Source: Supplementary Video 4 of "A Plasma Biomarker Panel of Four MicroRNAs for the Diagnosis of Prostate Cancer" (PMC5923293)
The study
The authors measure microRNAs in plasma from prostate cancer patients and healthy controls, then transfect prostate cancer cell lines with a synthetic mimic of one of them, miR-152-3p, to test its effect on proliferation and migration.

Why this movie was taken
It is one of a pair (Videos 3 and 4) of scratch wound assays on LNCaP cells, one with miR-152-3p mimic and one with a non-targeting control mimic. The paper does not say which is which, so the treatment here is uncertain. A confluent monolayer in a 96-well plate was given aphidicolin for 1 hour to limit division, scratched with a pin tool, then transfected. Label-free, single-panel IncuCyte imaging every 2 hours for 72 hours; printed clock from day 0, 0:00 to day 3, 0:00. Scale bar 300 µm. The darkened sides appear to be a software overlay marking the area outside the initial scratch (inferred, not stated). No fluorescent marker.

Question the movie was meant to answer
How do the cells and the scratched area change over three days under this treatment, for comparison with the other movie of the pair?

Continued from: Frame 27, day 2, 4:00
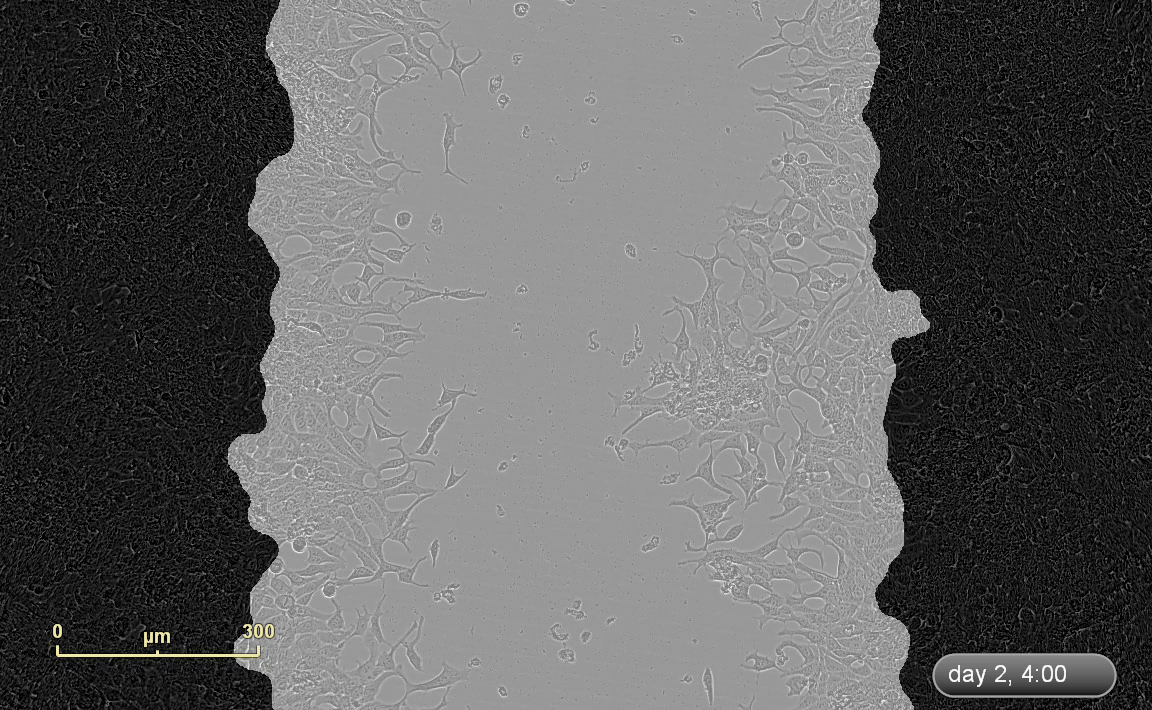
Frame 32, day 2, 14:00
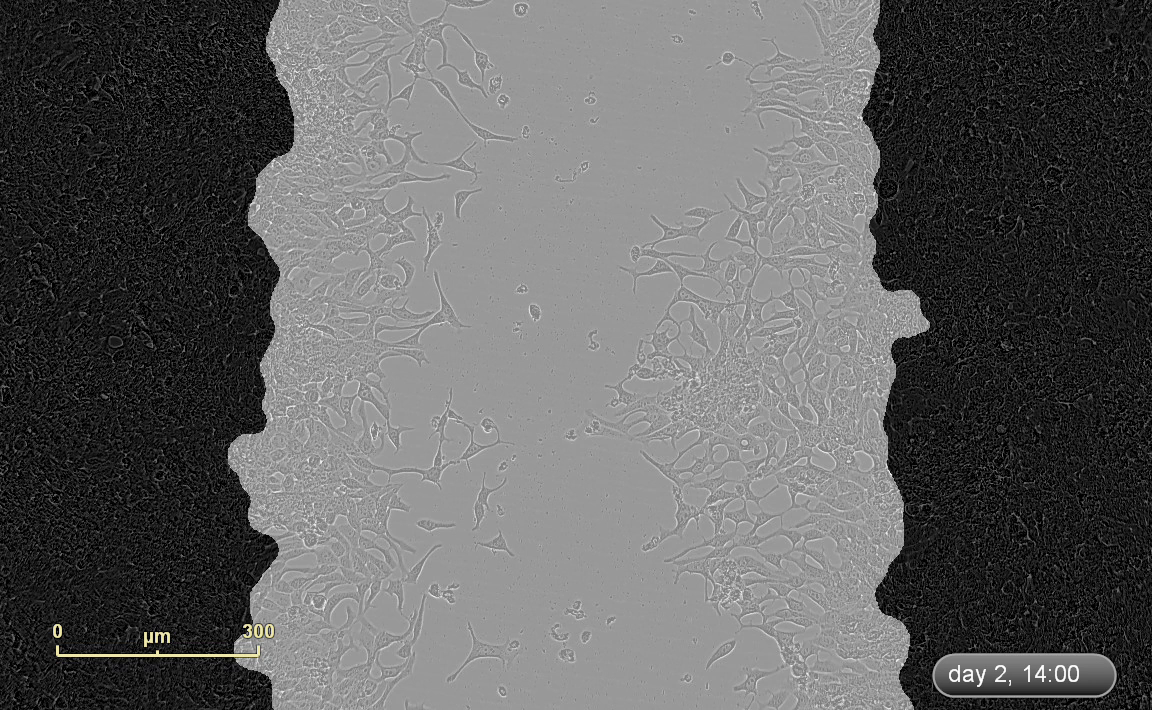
The wound fronts have gained ground, with the clump-side sheet now the stronger contributor. Above the clump, leaders advanced roughly 70 to 110 µm in ten hours, followed by branched, linked cells, so traction at the front is being matched by cells filling in behind. Two small remnants are now touched by the sheet, one above and one below the clump, without having moved themselves. Behind both clumps the large openings have become smaller, probably through division and spreading together, since most earlier round cells have been replaced by spread ones.

Opposite, escape still dominates. The two-cell chain broke within two hours: its front cell moved about 110 µm in total, first at roughly 15 µm per hour, then slowing almost to a stop. It lost its processes on the way and is now compact and oval, perhaps weakly attached, dividing or dying, while its rear partner drew back. Lower down, breakaway cells form a loose ring around a rounded cell, and others stand alone. The narrowest distance between fronts is now about 130 µm, but much of the gap remains open.

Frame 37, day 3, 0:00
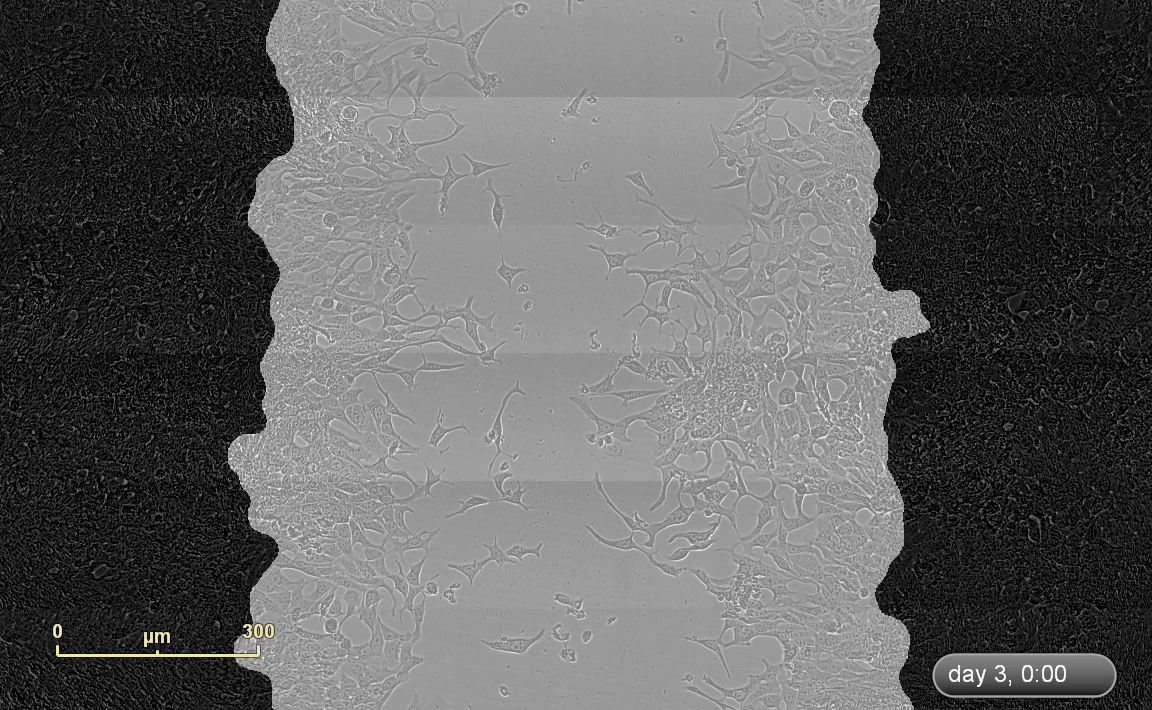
After three days, the wound is still open, and closure depends on loosely joined cells rather than continuous sheets. High on the side opposite the clump, the leader of a chain broke free and moved about 120 µm into mid-gap at a fairly steady 12 µm per hour, the most directed escape so far. Lower down, two touching cells separated but remain joined by a thin tether, probably a retraction fibre, though late division is possible. The compact oval cell shrank to a small remnant, so death or detachment now seems likelier than division.

On the clump's side, upper leaders gained about 50 µm by 18:01, then largely stalled, while lower cells later sent long processes 70 to 85 µm further. One cell escaped here too. The narrowest distance is now about 80 µm. Large round cells in both sheets suggest continuing mitosis, while persistent openings indicate incomplete sealing. Whether miR-152-3p shaped this outcome requires the paired well.

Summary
Cells at both edges of a roughly 900 µm wound were spreading by two to four hours (day 0, 2:00–4:00), probably through actin protrusion and new adhesions; time zero is too defocused to show the starting edge well. Pointed leaders followed, the furthest about 145 µm ahead by day 0, 16:00, while arches and openings behind them suggested tension against limited cohesion. Probable divisions were present from day 0, 2:00 in the sheets and from 6:00 at the edge, so aphidicolin had apparently not arrested every cell. A surviving clump flattened from day 0, 18:01 and appeared joined to the nearer sheet by day 1, 8:00–10:00, giving that side a forward island. From day 1, 16:00, more cells escaped singly, and one probably divided within the gap by day 2, 2:00. The cells behind filled many openings. By day 3, 0:00 the nearest opposing processes were about 80 µm apart, but the denser sheets remained several hundred micrometres apart. Closure thus combined migration, probable division and island capture, without producing a sealed epithelium.

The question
Partly answered. The movie clearly shows slow, incomplete closure: spreading fronts at day 0, 16:00, an expanding clump and probable divisions at day 1, 2:00, individual escape at day 1, 16:00, and an open gap with loose networks and single cells at day 3, 0:00. Away from the clump, the denser fronts advanced very roughly 200 µm per side, about 3 µm per hour. In the paired Video 3, cells covered a similar share of the gap at 16 hours (about 20%) but only about 42% at 72 hours, against about 66% here, and they look larger and flatter. The difference persists above the clump's level (about 58% here, against 41% for the matching part of Video 3). In other work a miR-152 mimic reduced LNCaP proliferation and Boyden-chamber migration (PMC4116499), so this faster well may be the control, but that is a guess: the treatments are unlabelled and each movie is one well. Division and the clump also prevent closure from measuring migration alone.

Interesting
First, the clump stayed compact for about 16 hours, then spread and joined the sheet. Adhesion may have overcome cell–cell tension, making residual islands a source of well-to-well variation. I am confident of the spreading, less so of true junctions. E-cadherin and paxillin imaging, and clump-free wounds, would test this.

Second, probable divisions ran through the whole movie despite aphidicolin, from round doublets in the sheets at day 0, 2:00 to one in the gap whose daughters dispersed by day 2, 4:00. The earliest were probably cells already past S phase, the later ones cells that recovered. Proliferation may therefore contribute to closure, and a mimic affecting division could look like one affecting migration. Confidence is fairly high for division overall, moderate for individual pairs. A nuclear reporter, EdU labelling and sustained arrest would separate the effects.

Third, many escaped cells wandered along the wound, while one leader crossed about 120 µm fairly directly on the last day. Weak cohesion may release cells without reliably guiding them. Confidence is moderate, as few were followed. Automated tracking with cadherin perturbation, across replicate mimic and control wells, would test it.

